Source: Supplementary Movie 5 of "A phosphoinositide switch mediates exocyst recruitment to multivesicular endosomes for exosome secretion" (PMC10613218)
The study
Multivesicular endosomes (MVEs) can fuse either with lysosomes or with the plasma membrane, where they release exosomes. The authors study what determines the route in cultured mammalian cells, mainly the human breast cancer line MDA-MB-231, testing phosphoinositide lipids and the exocyst, a vesicle-tethering complex.

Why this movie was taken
It belongs to the part asking which phosphoinositides are present on MVEs. It is time-lapse confocal imaging of living cells (MDA-MB-231 according to the text for this experiment) expressing GFP-P4C, a reporter that binds the lipid PI(4)P, and mScarlet-CD63, a marker of MVEs. No knockdown or drug is mentioned. Single panel, shown in green and magenta; presumably green is GFP-P4C and magenta is mScarlet-CD63, but the colour key is not stated for this file. The printed clock runs from 00:00 to 06:05, read as min:s, which gives about 5 s per frame over 74 frames. Scale bar 1 µm.

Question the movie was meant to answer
Where are the PI(4)P reporter and CD63 signals relative to each other in a living cell, and how does each behave over time?

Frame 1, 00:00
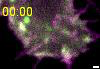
This is the edge of a living cell, probably MDA-MB-231, where multivesicular endosomes (MVEs) travel and some may fuse with the plasma membrane. CD63, a tetraspanin, is carried in MVE limiting membranes and internal vesicles. If an MVE fuses with a lysosome, that cargo is degraded. If it fuses with the plasma membrane, the internal vesicles leave as exosomes and some CD63 stays in the cell surface. Lipid kinases and phosphatases give each membrane a phosphoinositide identity that recruits trafficking proteins. P4C, a bacterial PI(4)P-binding domain, is known from other work to mark the Golgi and plasma-membrane pools (PMC4467491); endosomal PI(4)P is known from other methods too. The movie asks whether CD63-positive MVEs carry PI(4)P, and for how long.

At the start, taking the presumed channel assignment, the compartments already differ. A round body about 1 µm across is strong in P4C with little CD63, while its elongated neighbour near the cell margin is bright for both, a candidate PI(4)P-bearing MVE. Deeper in the cytoplasm, a patch is mainly CD63. Both markers line parts of the cell edge, and the thin protrusions are mostly CD63, consistent with tetraspanin in surface membrane. At this resolution, overlap could also mean closely apposed organelles, and one frame cannot show fusion.

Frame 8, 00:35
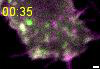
The candidate PI(4)P-bearing MVE keeps both its CD63 and its PI(4)P reporter for the full 35 s, staying within about its own length near the cell margin. The authors' arrow points at it at 00:05, so this is probably the vesicle they mean to follow. Because the two signals shift and change shape together, a single organelle is now likelier than a chance crossing, though a tightly tethered pair remains possible. Such limited movement could reflect docking or confinement by cortical actin; the movie cannot yet say which.

The P4C-rich, CD63-poor body comes close to it at 00:10–00:15, then separates with its composition intact, so the two show no sign of merging or mixing. It is probably a different PI(4)P compartment, such as a Golgi-derived carrier or another endosome.

At the base of the lower protrusion, a compact spot positive for both markers stands out until 00:10 and is gone by 00:15, while CD63 persists in the protrusion. At 00:15 a spot with both markers appears deeper in the cytoplasm for that frame only, probably another vesicle crossing the imaged plane. Loss of PI(4)P, fusion or movement out of focus could explain the first disappearance. Meanwhile the lower margin remodels, gathering both markers into a broader patch, perhaps folded membrane.

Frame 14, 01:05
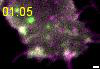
The candidate PI(4)P-bearing MVE stretches and then rounds up again at the cell margin, keeping both markers to 01:05. Compact at 00:40, about 1.5 µm long, it extends along the edge to nearly 3 µm at 00:45–00:55, shortens by 01:00 and is again compact against the margin at 01:05. Its far end is richer in P4C than CD63 at 00:50, but in that frame only; at 00:45 and 00:55 the two markers run evenly along it. A tubule pulled out by motors could produce the stretch, and in other work tubules do emerge from PI(4)P-containing endosomes (PMC4931008). A second, P4C-rich organelle sliding past would look similar, so the single-organelle reading is less secure than I suggested. Neither lasting separation nor a loss of signal indicating fusion with the plasma membrane is visible.

The P4C-rich, CD63-poor body stays distinct nearby, so PI(4)P does not by itself identify an MVE. At the lower margin the double-positive patch persists, while the protrusion base remains CD63-rich, consistent with different surface-membrane composition.

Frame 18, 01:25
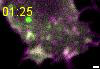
The candidate PI(4)P-bearing MVE is leaving the cell margin with both markers still on it, which argues against stable docking there and weakens my earlier suggestion of confinement. It stretches along the edge at 01:10, becomes a short rod with a P4C-rich inner end at 01:15, curves into a hook at 01:20 and is compact again by 01:25, about 1.5 µm from its 01:05 position and slightly deeper in the cytoplasm. Motors pulling on a flexible endosome could produce this sequence, although a tethered P4C-rich partner is still possible. CD63 is not dispersing into the adjacent surface, so there is no sign of fusion with the plasma membrane.

The P4C-rich, CD63-poor body barely moves, so the MVE's displacement is not simply whole-cell drift.

At the lower margin, the double-positive patch extends a pointed protrusion by 01:10, which then broadens. This supports folded surface membrane, probably pushed out by actin, rather than a cluster of MVEs.

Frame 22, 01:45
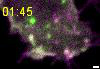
The candidate PI(4)P-bearing MVE has stopped its inward excursion and keeps being remodelled, with both markers still on it at 01:45. It lies across its earlier axis as a short rod at 01:30, rounds up at 01:35 and then stretches toward the double-positive patch at the lower margin. At 01:40 a P4C-rich end leads this extension, but at 01:35 and 01:45 the markers are nearly even along it, so the movie does not show one end staying P4C-rich through every turn. A PI(4)P-rich tubule or domain and a tethered partner both remain possible. The organelle looks narrower at 01:45, but tilt or focus could explain this, and no CD63 spreads into nearby surface membrane, so fusion is not shown. The authors' arrow, beside it again at 01:35, probably flags the same organelle as at 00:05.

The P4C-rich body drifts about 0.7 µm inward and remains separate, still with little CD63. A second, smaller P4C-rich spot enters view at 01:40 deep in the cell near the opposite edge. The lower patch loses its point and rounds, while the upper margin bulges outward, consistent with continuing actin-driven surface remodelling.

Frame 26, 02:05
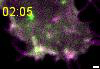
The candidate PI(4)P-bearing MVE now reaches the double-positive patch at the lower margin and remains joined to it, or pressed against it, for about 15 s. It thins into a short stalk by 01:50, and at 02:05 it is still a rod nearly 2 µm long carrying both markers, though dimmer than at 01:45. Where it meets the patch, a compact P4C-rich focus strengthens from 01:50. This may be the MVE's leading PI(4)P-rich domain moving into the patch, or surface membrane folding there. Gradual dimming without a spread of CD63 does not show fusion, and focus change could contribute. The patch itself may therefore include endosomal membrane, so my folded-surface reading is less certain.

Next to that focus, a CD63-richer arm runs along the margin, so the markers are not evenly mixed. The P4C-rich body still carries little CD63, while the deeper CD63-rich compartment elongates with little P4C, suggesting that PI(4)P differs among CD63 compartments.

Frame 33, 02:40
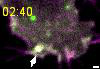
The candidate PI(4)P-bearing MVE appears to draw its stalk into the double-positive patch and gather there as a compact body. The stalk tapers from 02:10, is nearly gone by 02:15 and absent at 02:20, when a rounded, P4C-rich body about 2 µm across sits at the margin. From 02:35 it tightens to about 1.5 µm, with CD63 and P4C more evenly matched, and by 02:40 a paler strip of margin lies outside it. Release of motor tension or rejoining of a PI(4)P-rich tubule with its CD63-rich body could explain this, as could two overlapping organelles turning or coming into focus.

The authors' arrow supports following this body as an MVE, so my folded-surface reading explains at most part of the patch. Both signals stay concentrated, so fusion with the plasma membrane is not evident.

The P4C-rich body remains separate. The deeper CD63-rich compartment loses its bright signal abruptly between 02:15 and 02:20, probably by leaving the focal plane, which shows how fast an organelle can vanish here without evident fusion. The small spot near the opposite edge moves slowly outward and by 02:35 carries CD63 as well as P4C, so it may be a second PI(4)P-bearing MVE. A blunt protrusion grows at the opposite margin.

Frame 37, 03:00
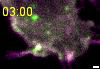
The MVE stays just inside the cell margin and keeps both markers, so its PI(4)P has now lasted three minutes in a CD63-positive compartment. It holds an oblique shape about 2 by 1 µm from 02:45 to 03:00, changing length by only a few tenths of a micrometre and hardly moving, so it is steadier here than in its earlier stretching. By 03:00 it has a bright core about 1 µm across with a faint P4C-richer fringe on its margin-facing side, which could be a short PI(4)P-rich domain or a neighbouring membrane. A paler lobe of cell edge, up to about 1 µm deep, separates the core from the outside, so close contact with the plasma membrane is not evident here.

The neighbouring surface strand brightens more than twofold in CD63 by 03:00, and its weak P4C rises in roughly the same proportion. This suggests more surface membrane gathered or came into focus, rather than CD63 delivered by fusion; the MVE also remains bright. The P4C-rich body still carries little CD63, while the CD63-rich protrusion base becomes more compact, so the markers' separate distributions persist.

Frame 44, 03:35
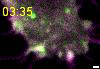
The MVE keeps both markers to 03:35, in nearly the same overall balance, while its shape changes again. The organelle broadens to about 2 µm at 03:10, with a patchy, almost ring-like outline, and is compact again by 03:25–03:30. By 03:35 it stretches along the margin, CD63-richer near the strand's base and P4C-rich at the opposite end. A PI(4)P-rich domain or short tubule could lie there, as could a tethered partner; earlier in this interval the markers are too evenly mixed to follow one P4C-rich side.

The surface strand thins and fades while the cell edge beside it becomes concave and part of the lobe outside the MVE withdraws, leaving the organelle nearer the edge. Its earlier brightening therefore did not last, which further weakens fusion as the explanation. The MVE also stays bright, without CD63 spreading from it.

Farther along the margin, a broad patch that has brightened for about a minute is at its strongest by 03:20–03:35, with both markers rising equally, probably folded or thickened cell edge. The CD63-poor P4C body remains separate.

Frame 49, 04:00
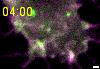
The MVE is moving back from the cell margin while the surface in front of it pushes out, so the close approach at 03:35 did not lead to stable docking. By 03:40 it is strong in both markers at the edge. It turns into an oblique rod at 03:45, shifts inward at 03:50 and rounds up at 03:55. By 04:00 its dimmer core lies nearly 1 µm deeper than at 03:40, with a P4C-rich cap now facing the cytoplasm. Motor pulling would fit this, and the cap could again be a PI(4)P-rich domain or a tethered partner.

The concave edge fills in from 03:50, probably by actin-driven protrusion, with a pale, double-positive lobe. Some endosomal membrane might have entered it, but the gradual dimming could equally be focus change, so fusion is not shown.

The P4C-rich body stays CD63-poor, while CD63-rich protrusions become clearer at the lobe and opposite margin, so tetraspanin-rich surface still lacks matching P4C.

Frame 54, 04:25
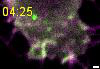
The MVE reverses its retreat, moving about 1 µm back to the cell margin within 5 s, then is drawn out and dims without a clear sign of fusion. At 04:05–04:10 it is a compact oval, again bright for both markers and marked by the authors' arrow. The dimming at 04:00 was therefore probably tilt or focus, not membrane lost into the lobe.

It lengthens at the edge at 04:15, and by 04:20 it is a thinner, paler strip about 2.5 µm long. By 04:25 the strip forms one side of a double-positive ring about 2.5 µm across with a dim centre. Motors may be stretching the MVE alongside a folding surface ruffle or a forming macropinosome. Fusion could also spread markers this way, but both signals remain on the strip.

Beside the CD63-rich protrusion base, a P4C-richer strand grows outward from 04:10, so neighbouring surface membranes still differ. The CD63-poor P4C body moves roughly 0.6 µm toward the margin, unchanged in composition.

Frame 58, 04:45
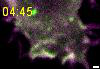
The MVE can no longer be followed as a separate body, because its membrane and the surface folds around it are being rearranged together. The double-positive ring lasts until about 04:40. One side tightens at 04:35 into a bright focus about 1 µm across, with a P4C-richer inner part, and this may be the MVE shortening again. The ring then flattens, and by 04:45 both markers line a concave stretch of margin nearly 4 µm long, P4C-richer on its cytoplasmic side. A ruffle folding down, with the MVE stretched beneath it, would fit this; the ring did not move inward as a vesicle, which weakens the macropinosome idea. Fusion could also spread both markers along the edge, but the band remains bright, so the outcome is unresolved.

The CD63-poor P4C body returns nearly 1 µm inward by 04:45, separately from the margin. Near the opposite edge, the small spot that entered view at 01:40 has moved roughly 3 µm and still carries both markers, clearest at 04:30. Its slow, steady course fits an endosome, possibly another PI(4)P-bearing MVE.

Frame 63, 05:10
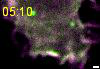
The MVE probably re-emerges from the remodelled margin as a compact body still carrying both markers, which argues that the band at 04:45 was not CD63 and PI(4)P dispersing after fusion. The nearly 4 µm band brightens at 04:55, gathers into a short focus at 05:00, broadens and pales at 05:05, and by 05:10 is a bright rod about 2 µm long against the edge. Meanwhile a faint arc of membrane behind it fades by 05:00, as expected if a surface ruffle flattened. A tightening surface fold could also concentrate both markers, so identity with the original MVE is not certain.

P4C is richer on the rod's cytoplasmic side and CD63 on its outer side. The rest of the cell margin shows the same order, so part of this probably comes from CD63-rich surface membrane overlapping the rod rather than from the MVE itself. The inner side is richer in P4C than the ordinary margin, however, so a PI(4)P-rich domain or partner remains possible.

The spot near the opposite edge moves almost 1 µm and has become P4C-richer by 05:10, so calling it another MVE is now less secure. The CD63-poor P4C body persists, and a double-positive lobe fills out beyond the CD63-rich protrusion base.

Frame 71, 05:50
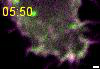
The MVE abruptly loses both markers at the cell margin between 05:30 and 05:35, the strongest candidate yet for fusion with the plasma membrane. It first slides roughly 0.6 µm along the margin while shortening. Its P4C-rich inner end forms a distinct bud-like spot at 05:15, perhaps a domain or tethered partner, and by 05:30 the organelle is about 1 µm across, still bright for CD63 and PI(4)P, with the authors' arrow beside it. It does not reappear by 05:50.

Exosome release plus dilution of remaining CD63 and PI(4)P into the surface would fit. In other cells, CD63 signal at fusion sites fades over about 2 s in one study (PMC10497535) but averages over 100 s in another, attributed to slow dispersal of released exosomes (PMC5839777), so a loss within 5 s is compatible but not diagnostic. No lasting CD63 gain is resolved in the nearby margin, and sudden exit from focus would look similar. If this was fusion, the MVE kept PI(4)P until within 5 s of it.

Near the opposite edge, a second P4C-rich spot enters at 05:15 and moves toward the first. The pair blurs for one frame at 05:35 and is one elongated patch from 05:40, through merging or overlap. The second has little CD63 and is probably not an MVE; the first carried more CD63 earlier, so its identity stays open.

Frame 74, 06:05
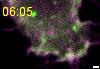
The MVE has not come back by 06:05, 30 s after its signals vanished. That makes a brief dip out of focus less likely, but a lasting move to another depth would look the same; the deeper CD63 compartment lost at 02:20 also stayed away. Fusion with the plasma membrane therefore remains plausible and unproven. The CD63-poor P4C body stays bright and the protrusions stay sharp, so a focus shift or bleaching across the whole cell is unlikely, although the MVE alone could have moved deeper. A dim streak with both markers, slightly P4C-richer, appears behind the lower margin at 06:00–06:05, about 3 µm from where the MVE was lost. It may be another endosome or a membrane fold, and I cannot exclude the lost MVE.

Near the opposite edge, the elongated P4C-rich patch becomes one compact spot, about 1 µm across, from 05:55. Merging or rotation would fit, and CD63 remains weak there.

Overall, this CD63-positive MVE appears to hold its PI(4)P reporter for about 5.5 min, with no loss of PI(4)P before CD63 resolved at 5 s intervals. Exosome release itself is not seen.

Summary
MVEs carry CD63 toward either lysosomal degradation or fusion with the plasma membrane, and their phosphoinositides help select the proteins that act on them. Assuming the presumed channel assignment, one CD63-positive MVE near the cell margin, marked by the authors' arrow from 00:05 to 05:30, carries the PI(4)P reporter from 00:00. It does not dock stably. It stretches and rounds up repeatedly (00:40–01:45), joins or presses against a double-positive margin patch by 02:05, and gathers there by 02:20–02:40. It retreats nearly 1 µm by 04:00 and returns within 5 s, probably moved by motors and remodelling cortex. From 04:25 to 04:45 it becomes inseparable from a ring, then a band, of surface folds, and a compact body, probably the same MVE, re-emerges by 05:10. That body loses both markers between 05:30 and 05:35 and has not clearly returned by 06:05. This would fit fusion, but departure from the focal plane remains possible: a deeper CD63 compartment vanished just as abruptly at 02:15–02:20. A P4C-rich, CD63-poor body persists throughout, while the cell surface ruffles and protrudes.

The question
The movie answers this partly. PI(4)P reporter and CD63 coincide on one MVE (00:00, 01:45, 03:00), and the balance between them changes little. They move together for about 4 min, or 5.5 min if the body after 04:45 is the same organelle, as the authors' arrow implies, then disappear within one 5 s interval (05:30–05:35). No earlier loss of PI(4)P is resolved. A smaller spot near the opposite edge, followed from 01:40, also carries both markers, most clearly at 02:35–04:45, before becoming P4C-richer. The signals separate elsewhere: a P4C-rich body has little CD63 (00:00, 06:05), a deeper compartment is CD63-rich with little P4C (00:50–02:15), and thin protrusions are mainly CD63 (03:00). Both markers also line the cell edge, CD63 on the outer rim. So few organelles, limited resolution and an unproven fusion event leave generality and fate open.

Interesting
First, P4C is sometimes richer at one end of the MVE (00:50, 01:15, 01:40, 03:35). It could be a PI(4)P-rich tubule or a tethered partner. I am fairly sure of it in those frames, but it does not persist from frame to frame, and movement between channel captures or coarse colour resolution could exaggerate it. The inner P4C and outer CD63 layering at 04:45–05:30 is shared by the ordinary cell margin. Fast simultaneous super-resolution imaging with tubule markers, plus acute inhibition of PI4-kinases, would test this.

Second, the CD63-poor P4C body stays bright for six minutes without visibly mixing with the MVE. I am confident of its persistence, but its identity is unknown: Golgi-derived carrier, other endosome or reporter aggregate. A non-binding P4C mutant, a second PI(4)P probe and organelle markers would distinguish these.

Third, the thin protrusions are CD63-rich without matching P4C. They could be tetraspanin-rich surface domains low in PI(4)P. I am fairly sure of the pattern but less sure of its meaning, because channel scaling or weak reporter signal could produce it. A plasma-membrane dye, surface CD63 labelling and ratio imaging would test this.

